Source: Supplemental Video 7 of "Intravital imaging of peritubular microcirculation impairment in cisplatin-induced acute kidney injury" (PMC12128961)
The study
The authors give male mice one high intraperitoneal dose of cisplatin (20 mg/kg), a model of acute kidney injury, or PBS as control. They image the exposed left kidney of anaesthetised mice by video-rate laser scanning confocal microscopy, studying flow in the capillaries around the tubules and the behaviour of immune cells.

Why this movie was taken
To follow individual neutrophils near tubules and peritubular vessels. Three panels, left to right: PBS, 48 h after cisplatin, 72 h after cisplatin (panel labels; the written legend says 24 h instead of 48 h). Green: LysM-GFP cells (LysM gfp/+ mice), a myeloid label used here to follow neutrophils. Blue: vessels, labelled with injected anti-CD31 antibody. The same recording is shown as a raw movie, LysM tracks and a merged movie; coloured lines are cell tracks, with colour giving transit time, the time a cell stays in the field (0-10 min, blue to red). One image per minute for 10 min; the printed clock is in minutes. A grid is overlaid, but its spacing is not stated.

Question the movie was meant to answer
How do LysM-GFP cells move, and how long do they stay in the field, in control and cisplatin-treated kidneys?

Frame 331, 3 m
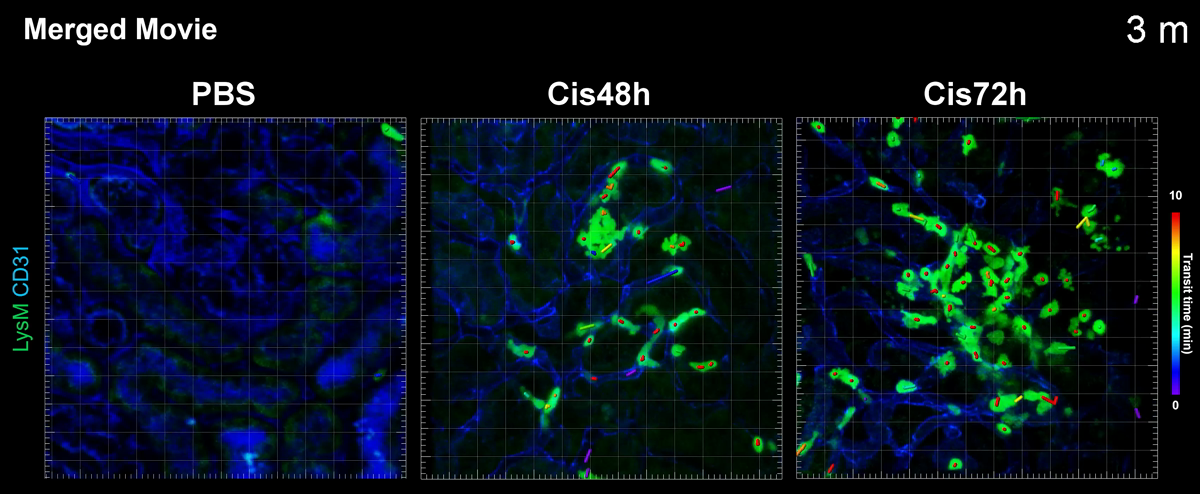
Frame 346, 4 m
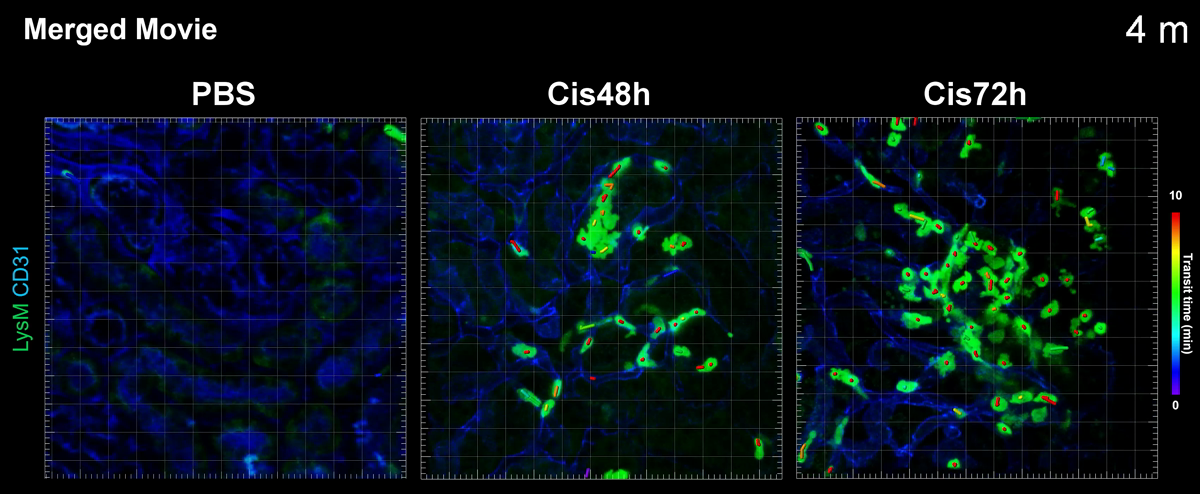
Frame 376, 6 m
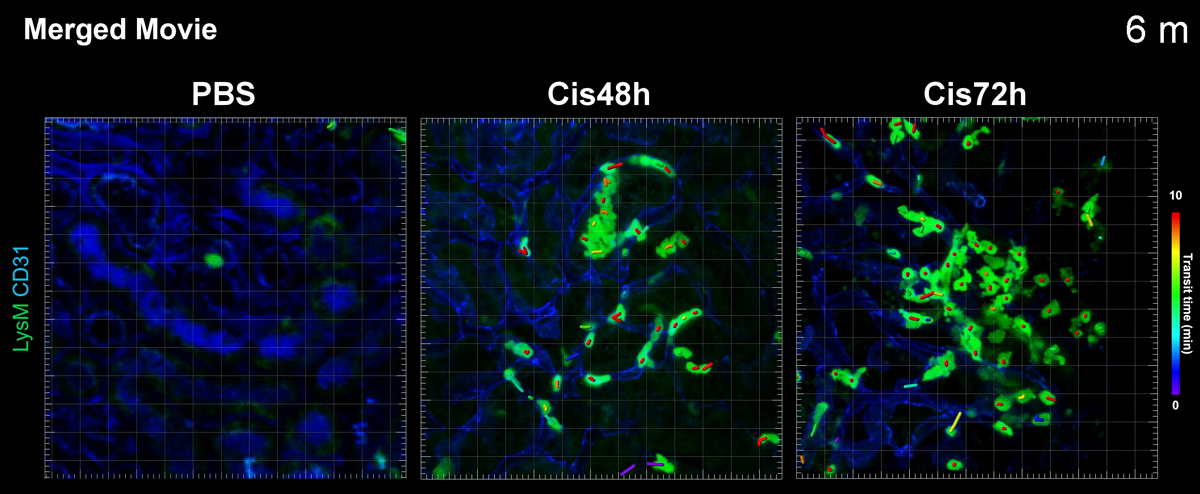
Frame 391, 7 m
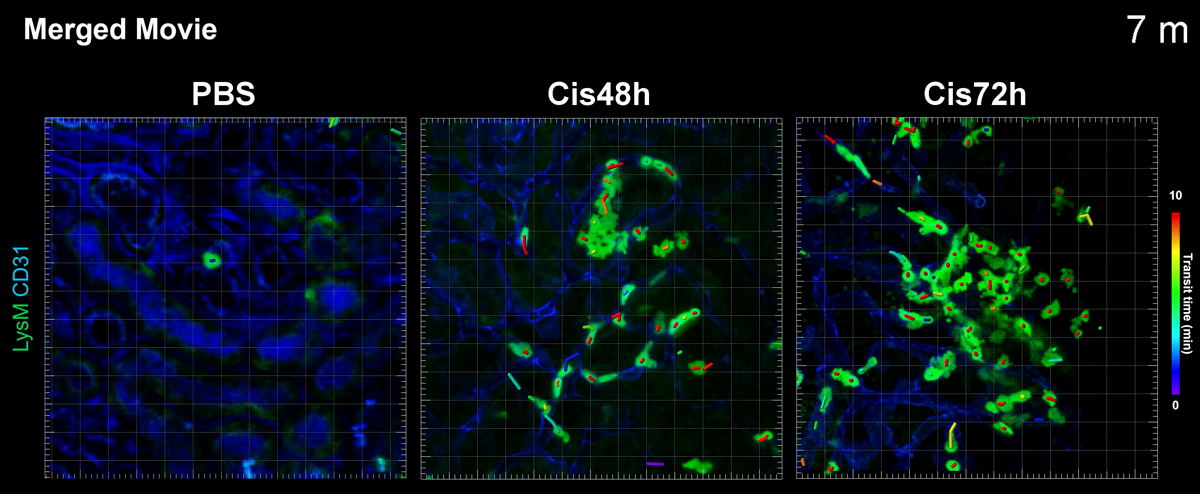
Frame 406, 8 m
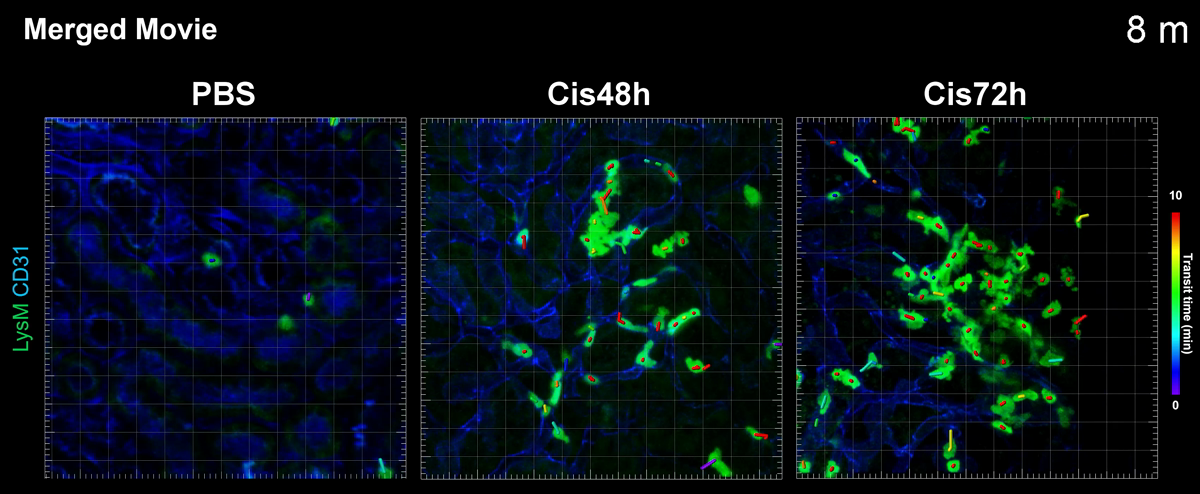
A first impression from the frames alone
Separate control tubule lumens fill and clear with CD31-channel signal in at least two episodes. Seen: signal fills the upper right-hand tubule and lower profiles at 3 m, drops by 4-5 m, then fills the long curved lumen and others at 6 m and fades by 8 m. Nearby CD31-outlined rings stay dark inside with steady outlines. Known: endothelium cannot place CD31 in a lumen within a minute, and intact IgG is poorly filtered, while free dye or small fragments can be. Inference: small label species are filtered and carried by tubular fluid, and the repeats suggest filtration or flow varies between nephrons or over time. If so, an accidental readout of nephron function sits inside a leukocyte movie. One image per minute could alias faster oscillations such as tubuloglomerular feedback.

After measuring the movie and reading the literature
Control kidney tubules fill one after another
In a healthy mouse kidney filmed once a minute, eleven tubule channels filled with dye-coloured fluid at different minutes, and in eight of them the dark centre of the tubule became clearly darker at that same minute, as if closed tubules were opening when fluid arrived.

What is untested comes first. There is one control field, sampled once a minute, with no z-stack, no free-dye or isotype control and no second mouse. Cause and carrier are therefore inferred.

What is seen is plain. Eleven tubule lumens in the PBS panel fill with far-red signal and clear: six at 2-3 minutes, one at 5, four at 6-7. None of the eleven refills, so the reader's "repeats" are different tubules. Early fills mostly vanish by the next image; late ones linger about two minutes. Surrounding CD31 outlines stay in register, outside tissue only dims, and no PBS blue pixel is saturated. CD31 cannot move into lumens; the antibody was made with reactive Alexa Fluor 647 and given two hours earlier, so free dye or fragments are the likely carrier.

A second measurement suggests more. In the green-only segment, tubule-core autofluorescence falls relative to the wall at each tubule's own fill minute, in 11 of 11. Eight of 11 exceed what same-shaped masks on unfilled tissue give; keeping lumens in their waves, p=0.0006; masking LysM cells changes nothing. The two lumens already bright at the start are the two weakest. The simplest reading is lumens widening as fluid arrives.

Several results count against it. Three of 11 steps are ordinary for unfilled tissue, and in 4 of 11 the change does not last three minutes. Outer radius rises in 6 of 6 profiles by one estimate but in only 2 of 3 by another. Texture match is lowest at the first wave, so a small focus change may contribute. The autofluorescence is faint.

I favour staggered flow through tubules that had been narrow or stalled in an exposed kidney. The paper's autofluorescence images do show closed-looking beside open lumens in PBS. The main rival is one filtered bolus moving through successive segments, as in the paper's Video 2; no plasma rise is seen, but one-minute images could miss it. Aliased feedback oscillation is neither supported nor excluded.

The paper does not report this: its text, Fig. 4 and all five supplementary figures were checked. Luminal passage of filtered tracer is well known, as are late label fragments in distal lumens (PMC9522658). What remains new is core darkening timed to each tubule's own filling, in one field. The practical warning is that far-red "vessel" signal here is not always vascular.

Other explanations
1. One filtered bolus (for example a catheter flush) passing successive segments, widening lumens as volume arrives. For: video 2 in PBS shows S1 at 7-8 s, S2 at 12-27 s, collecting ducts at 5 min; late fills here come 3 min after early ones and linger. Against: no plasma rise in 10 images, though one-minute sampling could miss it; no injection described during this recording. 30%.
2. Staggered release of breakdown products from proximal cells into distal lumens (PMC9522658). May explain the label; abrupt waves not expected. 10% as sole cause.
3. Focus change. Against: 5-7 m texture in register, neighbours fill at different minutes, unfilled tissue has no mean step. For: texture match lowest at 2-3 m, slow drift. 4% for filling; perhaps 20% for part of the core darkening.
4. Crosstalk, rendering or compression. Against: blue not drawn in the green-only segment; darkening outlasts blue in 7 of 11. For: in 4 of 11 it does not last. 2% for filling; about 10% for the darkening.
5. Aliased fast flow oscillation (tubuloglomerular feedback). 0 of 11 lumens refill; not excluded at 1 image per minute. 8%.

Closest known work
Nearest opened: PMC12128961 (source), Supplemental Video 2 / Fig. S1: filtered 4 kDa dextran passes S1, S2, collecting ducts in order. Same: one-pass luminal filling in sequence. Differs: intended bolus with visible plasma phase; no lumen widening reported.
PMC9522658 (opened, passages): fragments of filtered labelled proteins brighten distal lumens late. Same: label in lumens without plasma signal. Differs: no lumen-by-lumen waves or opening in the passages read.
PMC8210690 (opened, passages): single-nephron filtration from a Lucifer Yellow front. Same: luminal dye as a readout. Differs: intended tracer, seconds.
PMC8988037 (opened, passages): review; small dextran is concentrated in distal tubules and collecting ducts.
PMC8050301 (opened, passages): rat lumens narrow and block within 10 min of reperfusion; opposite direction, injury.
PMC10713540, PMC9113743 (not opened): nephron blood-flow oscillation and synchrony.
Left as new: core darkening timed to each tubule's own fill in an uninjured kidney, and its accidental appearance in a far-red vessel channel. Seven searches found no such report; the search reaches only titles and abstracts.

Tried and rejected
Focus jump as cause of filling; global gain change; saturation; refilling of the same lumen (0 of 11); plasma bolus visible in vessels (none); LysM cells near walls as cause of the ratio step (still 11 of 11 with cells masked); common-time step in all tissue (none in unfilled masks); flow direction along the curved tubule (already filled end to end at first sight; only the upper right tubule fills top first between 2 and 3 m); equivalent events in cisplatin panels (none clear). Withdrawn from my first version: that lumens 'mostly' stay open without a count (it is 7 of 11), that two of three tubules widened (estimator-dependent: 2 of 3 or 6 of 6), and 'eight searches' (seven).

